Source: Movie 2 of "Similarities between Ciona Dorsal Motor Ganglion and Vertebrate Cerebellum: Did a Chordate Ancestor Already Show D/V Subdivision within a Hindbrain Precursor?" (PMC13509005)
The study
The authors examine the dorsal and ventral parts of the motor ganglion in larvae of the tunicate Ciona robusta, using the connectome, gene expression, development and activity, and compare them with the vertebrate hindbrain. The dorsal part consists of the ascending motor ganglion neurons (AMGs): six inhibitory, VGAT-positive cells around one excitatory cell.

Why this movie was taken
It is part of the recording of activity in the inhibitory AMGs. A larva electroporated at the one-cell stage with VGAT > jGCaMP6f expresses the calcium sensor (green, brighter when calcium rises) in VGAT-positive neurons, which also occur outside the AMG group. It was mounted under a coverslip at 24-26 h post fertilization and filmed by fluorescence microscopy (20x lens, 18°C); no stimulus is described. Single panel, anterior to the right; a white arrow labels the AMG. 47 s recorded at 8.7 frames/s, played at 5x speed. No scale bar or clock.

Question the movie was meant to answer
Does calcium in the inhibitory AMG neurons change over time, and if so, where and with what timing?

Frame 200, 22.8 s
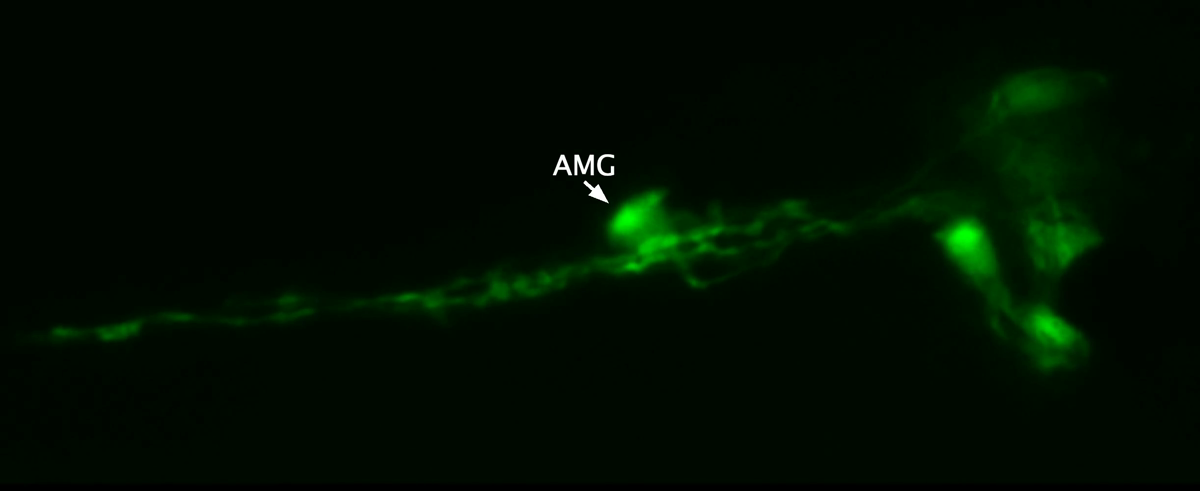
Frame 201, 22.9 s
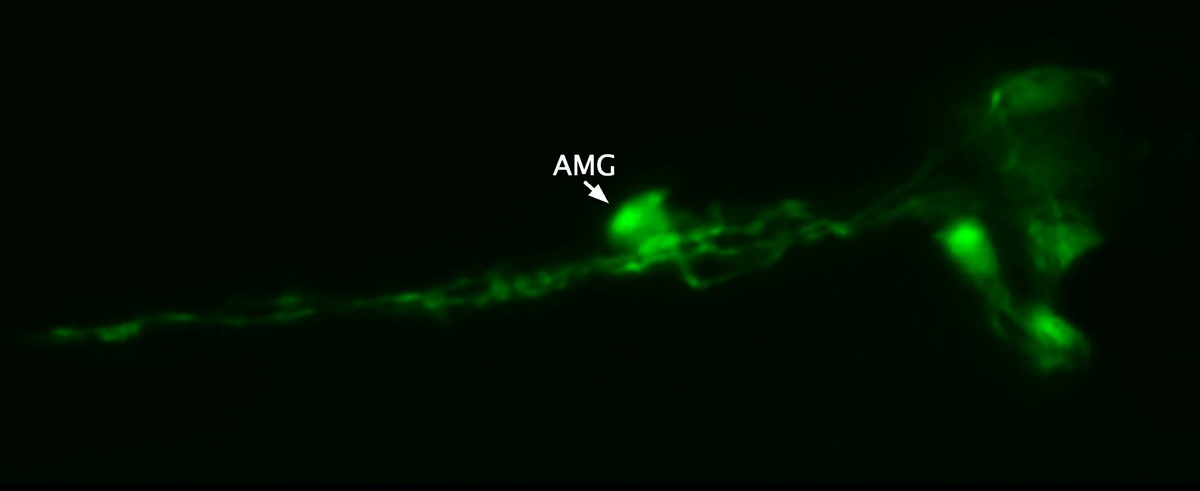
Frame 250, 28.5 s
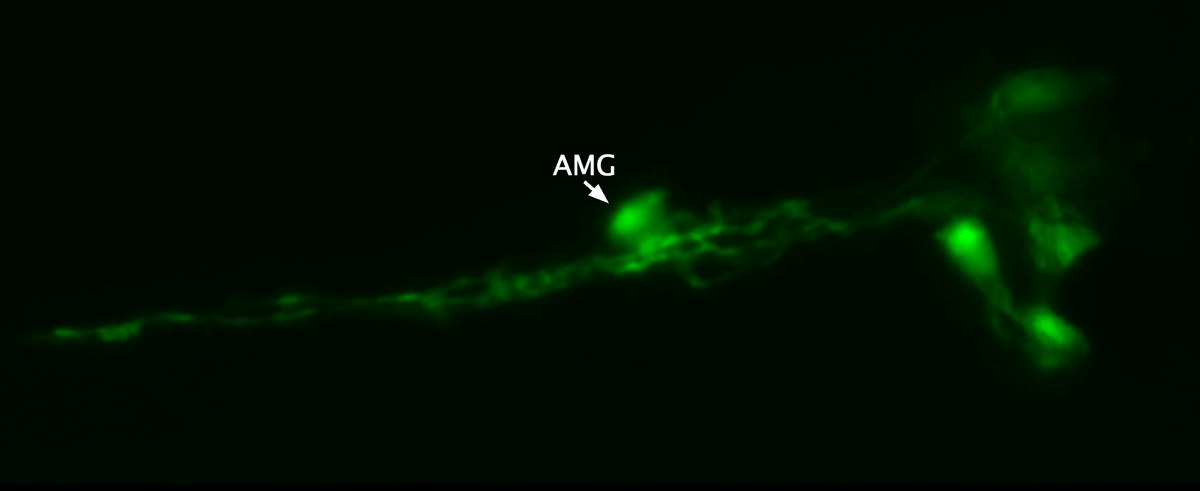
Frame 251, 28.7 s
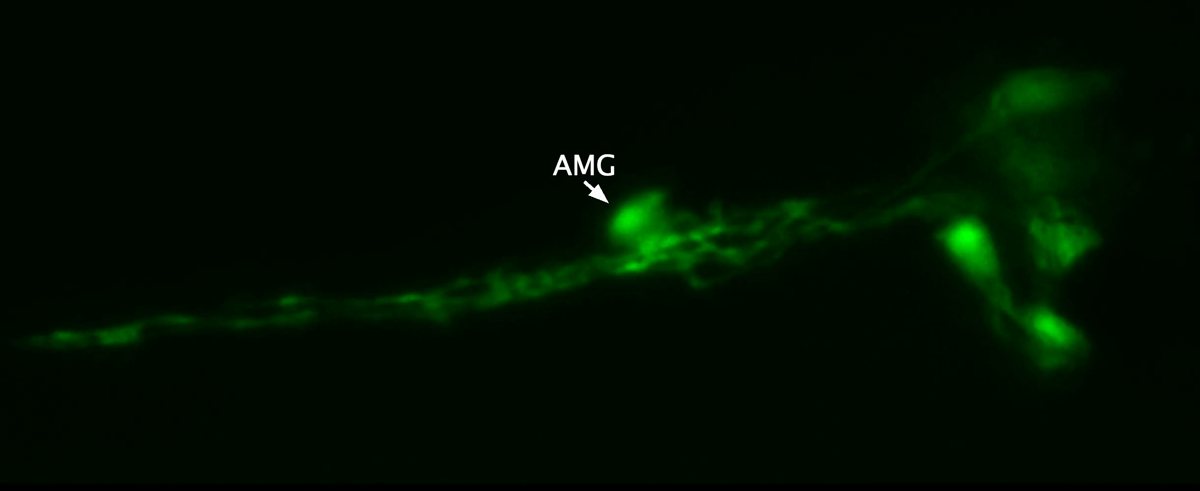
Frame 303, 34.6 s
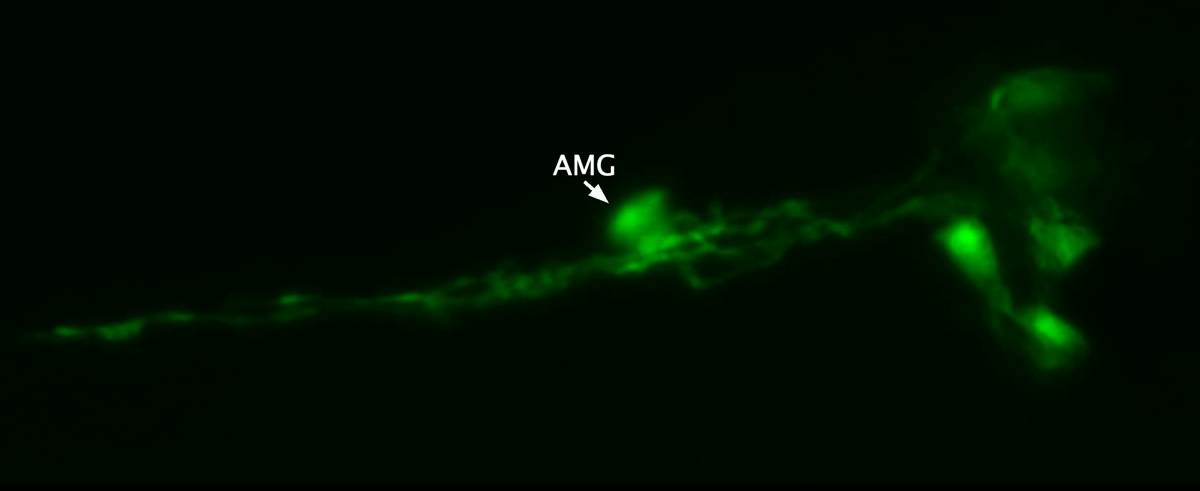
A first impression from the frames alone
A second VGAT-positive pathway fires once, separately from the AMG. Seen: between 28.5 and 28.7 s the tailward neurites, upper strand and dorsal brain body brighten while the dimmer AMG soma and arrival spot hardly change. This is the reverse of the AMG pattern, so neighbouring inhibitory paths meeting at the same brain structure can fire independently. Inference: the body is probably an eminens cell, from position only. The tailward reach of the active neurite is not explained by the background.

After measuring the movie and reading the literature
A brain-to-tail inhibitory nerve path fires alone once
In a sea-squirt larva given no stimulus that is described, one inhibitory pathway running from a body on top of the brain along a thin fibre into the tail gave a single calcium flash (one event in one larva), while the neighbouring inhibitory cells the film was made to show stayed quiet.

The movie was made to show spikes in the inhibitory AMG neurons. It also contains one event, in one larva, in something else. No repeat, marker or second larva is available, so what follows is firm about the signal and tentative about the cell.

At 28.5-28.7 s a thin fibre lights up along the whole field: from the tail along the ventral edge of the bundle, through the motor ganglion neuropil, up a faint strand, into a broad body on top of the brain. Every stretch rises within one or two frames and decays over 0.5-0.9 s. The first reader's own test supports it: light summed across the full width of the tail bundle rises in 10 of 10 segments, and the total jumps 18%, the largest in the movie. Shift is below half a pixel. The line from body to tail exceeds all 30 quiet moments in 51 of 51 steps, although it is very faint between x=880 and 920, where simple thresholding breaks it.

The AMG cells and their axon beads fall slightly at that moment, against clear rises at ten AMG spikes. Separation is not perfect in the numbers. A broad region round the AMG loop and the arrival spot rise a little at frame 251, and the pathway's own regions rise a little at 2-5 of 10 AMG spikes. Glow from neighbouring structures is the simplest cause, since a control area does the same, but weak co-activation is not excluded.

The first reader saw two paths meeting at one brain structure. A sharper reading is that the body is the soma of the active neuron and the fibre its descending axon, while AMG spikes light a separate thin process touching that body. The source paper names the eminens cells as AMG targets, and published maps place VGAT-positive eminens cells as the dorsal cap of the brain. Eminens identity is inferred (about 0.65). A second, coupled cell supplying the tail part remains possible; two bipolar tail neurons are VGAT-positive.

The source text and legends read describe only AMG activity, as does the preprint. The images of Figures 6 and 6-1 were not available, and Chung et al. 2023 could not be found, so absence from print is provisional.

The flash falls in the longest gap between AMG spikes, which would suit release from inhibition, but that gap is 22% of the movie and there is one event. Independent firing of two neurons is unsurprising. The value is a lead: the authors' five larvae, recorded for up to about 3 minutes, could test repetition and the AMG relation.

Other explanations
1. Two neurons firing together, such as a VGAT-positive bipolar tail neuron (BTN1/2 are VGAT+) or caudal inhibitory neuron for the tail part plus the dorsal cell (0.15-0.2). For: faint link at x=880-920, widefield merging, 8.7 frames/s. Against: line traceable in 51 of 51 bins, matching kinetics, no second soma lights in the field.
2. Another brain relay neuron whose fibre passes over the dorsal body (about 0.1). For: single plane. Against: the body fills broadly.
3. Movement or focus (0.02). For: slow drifts do alter the tail traces. Against: width-integrated rise in 10 of 10 segments, one fibre only, stable front cells, calcium-like time course.
4. Part of an AMG spike (<0.01). For: loop region and spot rise slightly. Against: AMG cells and axon beads fall at 251; separate track.
5. Illumination or compression jump (<0.01). Against: background and label unchanged.

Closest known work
Nearest: PMC13509005 (opened; source), spontaneous calcium transients in AMGs and their ascending axon from this same movie, and AMG-to-eminens wiring. Left as new: one separate event in a dorsal brain body and tail-reaching fibre.
PMC12338642 (opened; preprint): same.
PMC6499539 (opened): VGAT in an eminens cell, eminens named a relay for the peripheral nervous system; no eminens recording in the passages read.
PMC11419600 (opened): VGAT dorsal cap marks eminens cells; expression only.
PMC5140270 (opened): connectome; posterior brain relay neurons send axons to the motor ganglion; no activity, eminens tail reach not found in the passages returned.
PMC7596717 (opened): rhythmic calcium transients in gnrh2 cells of motor ganglion and nerve cord; different cells.
PMC8419522 (opened): VGAT map and vision; no eminens recording in passages returned. PMC8276506 (opened): no mention of eminens.
PMC9880257 (not opened, abstract only): motor neuron activity.
Chung et al. 2023, cited by the source for the method, was not found in the open collection and could hold prior recordings.

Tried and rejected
Sliding or refocusing: not the cause. Further events by template regression: none. Co-activation at AMG spikes: small rises at 2-5 of 10 spikes depending on region, similar to a glow-control area, not resolved. Continuity by thresholding broke at x=901; by path tracing it held in 51 of 51 bins. AMG suppression at the event: only the ongoing decay. Direction of travel: not resolved at this frame rate. Dependence on AMG pauses: not testable with one event. The apparent -2.8 px tail shift at frame 251 is explained by the lower fibre brightening beside steadier upper ones.

